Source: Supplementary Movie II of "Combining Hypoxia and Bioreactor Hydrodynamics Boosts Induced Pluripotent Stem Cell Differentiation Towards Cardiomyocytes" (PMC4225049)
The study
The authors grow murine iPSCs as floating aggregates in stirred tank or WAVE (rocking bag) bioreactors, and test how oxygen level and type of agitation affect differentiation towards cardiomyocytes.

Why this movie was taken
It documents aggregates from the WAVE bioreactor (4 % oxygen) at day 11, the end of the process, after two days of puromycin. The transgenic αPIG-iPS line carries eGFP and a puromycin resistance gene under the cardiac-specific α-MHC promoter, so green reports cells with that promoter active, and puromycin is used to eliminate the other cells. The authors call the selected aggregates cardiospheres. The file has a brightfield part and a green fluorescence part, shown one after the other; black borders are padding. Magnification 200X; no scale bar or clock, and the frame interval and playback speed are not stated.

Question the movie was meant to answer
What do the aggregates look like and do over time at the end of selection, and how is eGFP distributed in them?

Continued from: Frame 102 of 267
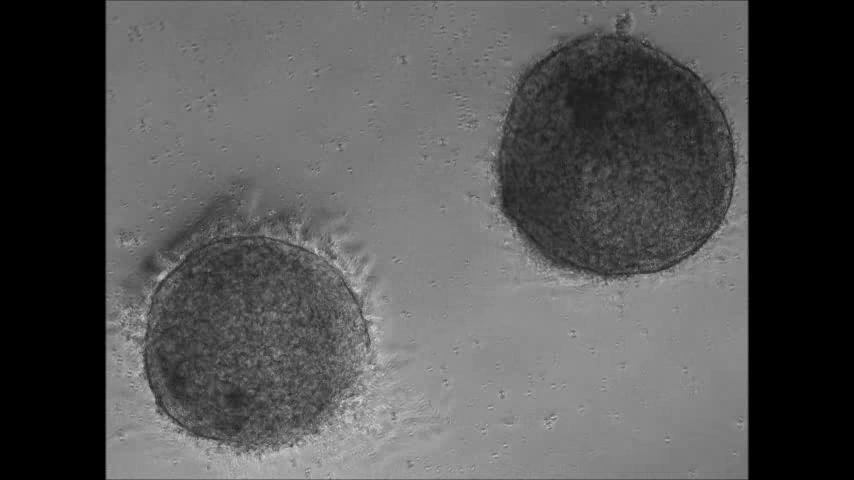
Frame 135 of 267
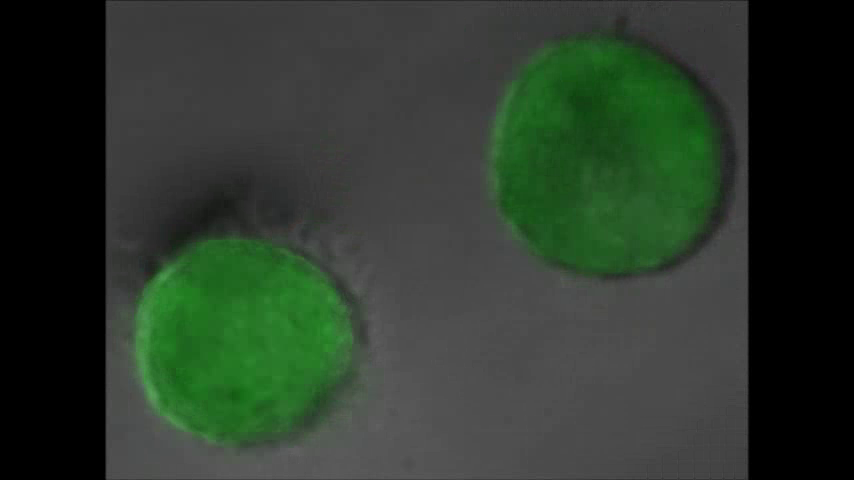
The darker cardiosphere completes a third beat, the paler one starts its fourth, and the movie reveals eGFP throughout both. After the paler sphere finishes relaxing, the darker one begins shortening about 42 frames after its second beat. It peaks at roughly 8% narrower and 10% shorter, again pulled in most at the clump, and in the fading brightfield image it relaxes almost to rest about 11 frames after onset. This is earlier than the frame 125 I predicted, so its pacing is less regular than I assumed. The paler sphere then contracts in brightfield about 39 frames after its third beat, keeping its interval.

The gradual eGFP rise is a cross-fade between clips, not promoter induction. The two clips record different moments: the fluorescence image shows the darker sphere at resting size while the brightfield still shows it contracted. In the fluorescence clip the paler sphere also becomes about 7% smaller at the end, a separate beat that probably overlaps the brightfield one by chance.

Nearly all of each sphere's projected area carries eGFP, so cells with α-MHC promoter activity are widespread, consistent with puromycin selection, although overlapping tissue could hide negative areas. The overlay makes dense regions look dim, so brightness differences cannot be judged yet. The surrounding coat lacks clear eGFP, supporting dead, unselected material.

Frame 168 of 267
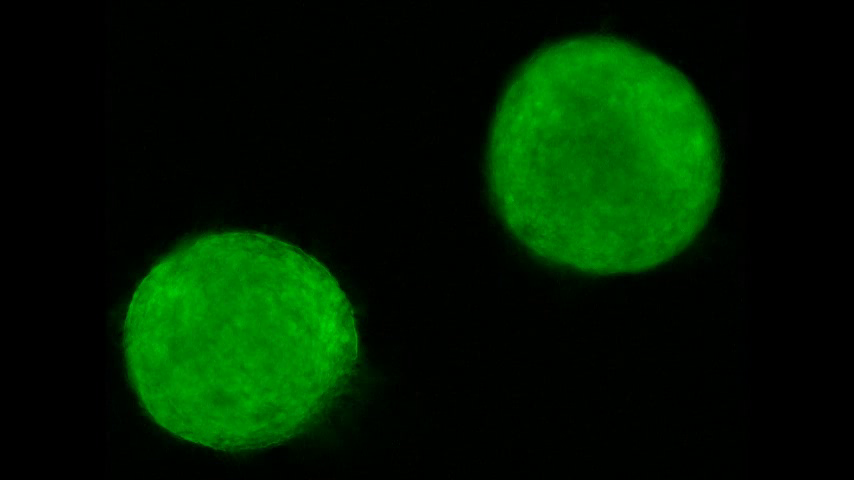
The darker cardiosphere contracts and relaxes while eGFP is imaged, so the same aggregate shows widespread α-MHC promoter activity and muscle function. After resting, it briefly becomes about 8–9% smaller in both directions, pulled in mainly from the clump side as in brightfield, then returns to its resting size. Its mean eGFP rises by about 20% and falls again with the beat, while the total light from the sphere changes by only a percent or two. This is too fast and reversible to be promoter regulation; shortening packs nearly the same protein into a smaller projected area.

The paler sphere expands by about 7% early on, finishing the beat it was in, then stays relaxed through its neighbour's beat.

With the brightfield gone, the two spheres are similarly bright, so the overlay exaggerated the darker one's dimness. At rest its centre is about a quarter dimmer than the tissue nearer its rim. The dimmest point lies nearer the centre than the dense brightfield patch did, so that patch alone does not explain it; light loss with depth or fewer expressing cells inside both would. The paler sphere's eGFP is much more even, except for one small spot about 17% dimmer than its surroundings, near where brightfield showed a dark patch. The fine mottling probably reflects cell-to-cell differences in expression and depth. A faint haze beside the paler sphere could be scattered light or a few eGFP-bearing cells or fragments in its coat.

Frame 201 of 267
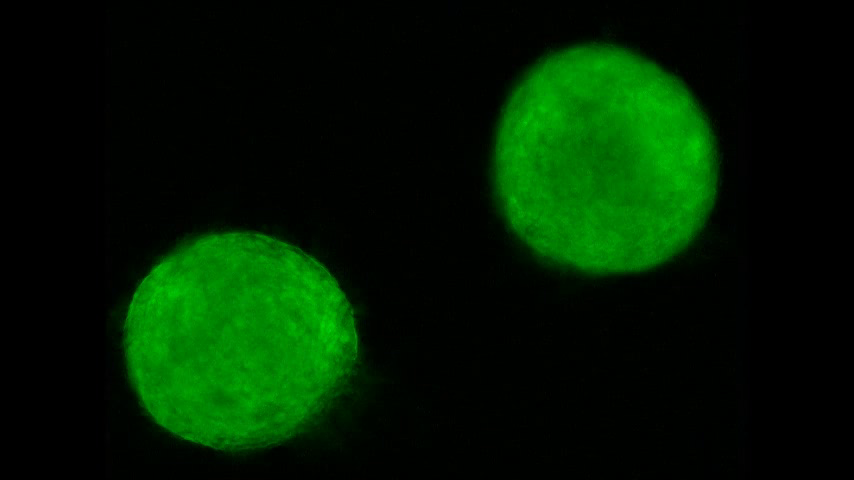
The two cardiospheres beat in turn: the paler one contracts and fully relaxes, and the darker one then begins a new beat. The paler sphere shrinks by about 4–5% in both directions while its eGFP brightens, then regains its size and brightness. This is its second beat under fluorescence, about 42 frames after the first, and links widespread α-MHC promoter activity to working muscle here too. The brightening again follows the shortening, as expected if the same protein is packed into a smaller projected area.

The darker sphere rests through that beat, then becomes about 4% smaller both ways and is still contracted at the end. This comes about 41 frames after its previous beat. Its margin opposite the clump again barely moves, so the uneven pull persists. Both shortenings are smaller than earlier peaks. New fluorescence images arrive only about every eight frames, so each beat is caught once, and calcium may be partly rising or falling at that moment; I would not call either beat weaker. The darker sphere's dimmer centre persists in both states.

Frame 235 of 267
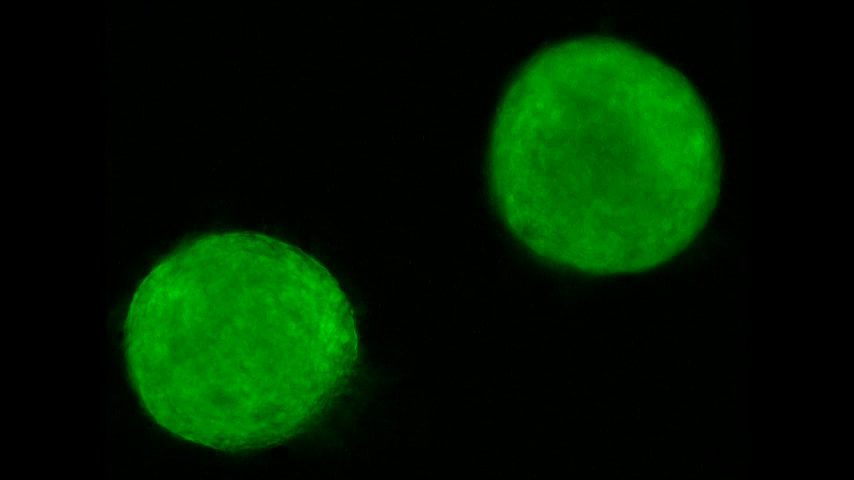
The darker cardiosphere finishes relaxing, the paler one completes a beat, and the darker one then contracts and relaxes again. The paler sphere becomes about 7% smaller in both directions and the darker one about 9–10%, each brightening and then returning to its resting size and eGFP level. That matches the darker sphere's earlier peaks, so its half-sized shortening in the last note was probably a partial phase of a beat, not weaker muscle. Calcium release and removal probably still work well in both.

The clump-side margin of the darker sphere again moves in most while the opposite one barely shifts, and its centre stays dimmer than its rim even when contracted.

The darker sphere's last two contractions begin about 34 frames apart, after 41 for the previous pair, against 42–47 in brightfield. With a new image only about every eight frames, this difference is a single image and does not show faster firing. Under fluorescence the darker sphere has followed the paler one by 16–17 frames each time. That steady lag could be chance at this coarse sampling or weak coupling, so the case for separate pacemakers still rests on the drifting lag seen in brightfield.

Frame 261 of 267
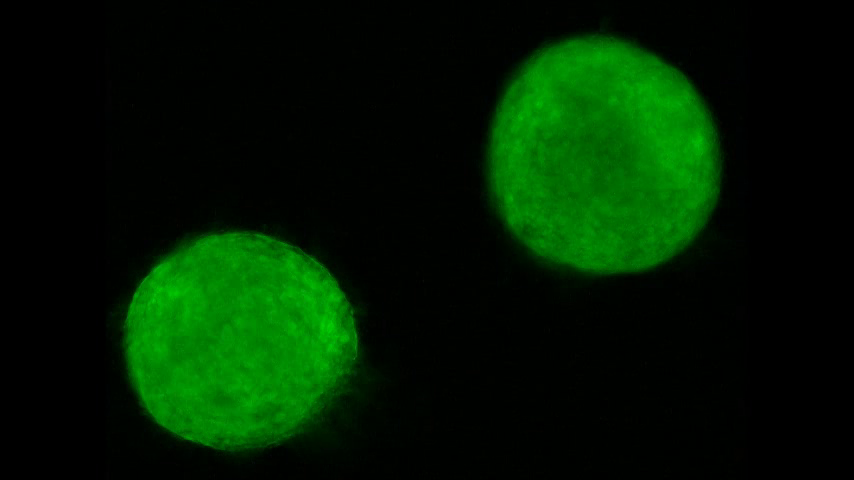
The paler cardiosphere contracts and relaxes once more before the end, while the darker one stays at rest. The paler sphere becomes about 6% smaller in both directions, its mean eGFP rises by about 15%, and it then returns to nearly its resting size and brightness. This beat begins about 42 frames after its last one. Its three intervals under fluorescence, roughly 42, 33 and 42 frames, average 39, the same as in brightfield. The sampling is too coarse for single intervals, but if both clips play at the same speed, excitation light has not visibly changed its pace.

The darker sphere may finish its relaxation with an expansion of about 1% or less, after which its outline is stable. Its calcium is probably low and few cross-bridges are attached. About 34 frames have passed since its last beat began, so the rest is not unusually long, and the neighbour's beat again brings no immediate response.

Between beats, eGFP keeps the same distribution and nearly the same brightness. It spans both aggregates with fine mottling, and the darker sphere's centre remains dimmer, through light loss in thick tissue or fewer expressing cells. The absence of obvious fading suggests little bleaching. The movie thus supports cardiospheres in which widespread α-MHC promoter activity accompanies working, probably independently paced muscle. It does not prove that every interior cell is a cardiomyocyte.

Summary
Each cardiosphere works as a small, probably self-paced piece of heart muscle. Probably, pacemaker-like cells reach threshold, excitation spreads through gap junctions, calcium release shortens the sarcomeres, and calcium removal lets the tissue recoil. The movie shows the mechanical result, not the electrical or calcium steps.

In brightfield, the paler sphere begins beats near frames 16, 55, 94 and, as the clip fades, 133, narrowing by about 7% when fully contracted and returning to its resting size. The darker sphere begins beats near frames 30, 77 and 119, narrowing by about 8–9% and shortening by about 10%, mostly from the side bearing a clump.

The movie cross-fades to a separate fluorescence recording between about frames 125 and 146. eGFP, reporting α-MHC promoter activity, spans both aggregates while they keep beating: the paler one near frames 135, 177, 210 and 252, the darker one near 152, 193 and 227. eGFP brightens briefly in each contraction while its total changes little, because the tissue becomes more compact. Both are relaxed at the end. Real frame rate is unknown, so beats per minute cannot be given.

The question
The movie answers the question clearly for appearance and behaviour, and partly for eGFP distribution. The aggregates are compact and nearly spherical, with a ragged coat that is probably debris from selection (frames 1, 76). They contract repeatedly and fully relax, out of step with each other: the darker sphere is contracted while the paler rests in frame 36, and the paler is relaxing while the darker rests in frame 102. eGFP covers nearly the whole projected area of both. It is mottled, fairly even in the paler sphere apart from one small dim spot, and about a quarter dimmer at the darker sphere's centre than nearer its rim (frame 173). Because light from different depths overlaps, the movie cannot show that every interior cell expresses eGFP, nor measure purity. In a similar mouse line, a longer puromycin selection left over 95% GFP-positive cells (PMC4445302).

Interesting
First, the two spheres keep different rhythms. The paler one beats about every 39 frames in both clips; the darker one's intervals are about 47 and 42 in brightfield, then 41 and 34. In brightfield its lag behind the paler sphere grows from about 14 to 25 frames, so separate pacemakers are likely. Under fluorescence the lag stays at 16–17 frames, but images come only about every eight frames, so this may be chance or weak coupling. No speeding up under excitation light is shown. Fast calcium or voltage imaging of spheres together and then moved apart would decide.

Second, the darker sphere repeatedly pulls in from the clump side while the opposite margin barely moves. This could reflect adhesion to the dish or uneven muscle. The asymmetry is well supported, its cause uncertain. Freeing and rotating the sphere, then staining sarcomeres, would separate these.

Third, a transparent ball filled evenly with eGFP should look brightest through its thick centre, yet the paler sphere is nearly flat and the darker one dims there. The dimmest point does not lie over the dense brightfield patch. Light loss with depth is probable; a core of dead or non-expressing cells is possible. Sections or cleared tissue stained for eGFP, cardiac troponin and cell death would decide.

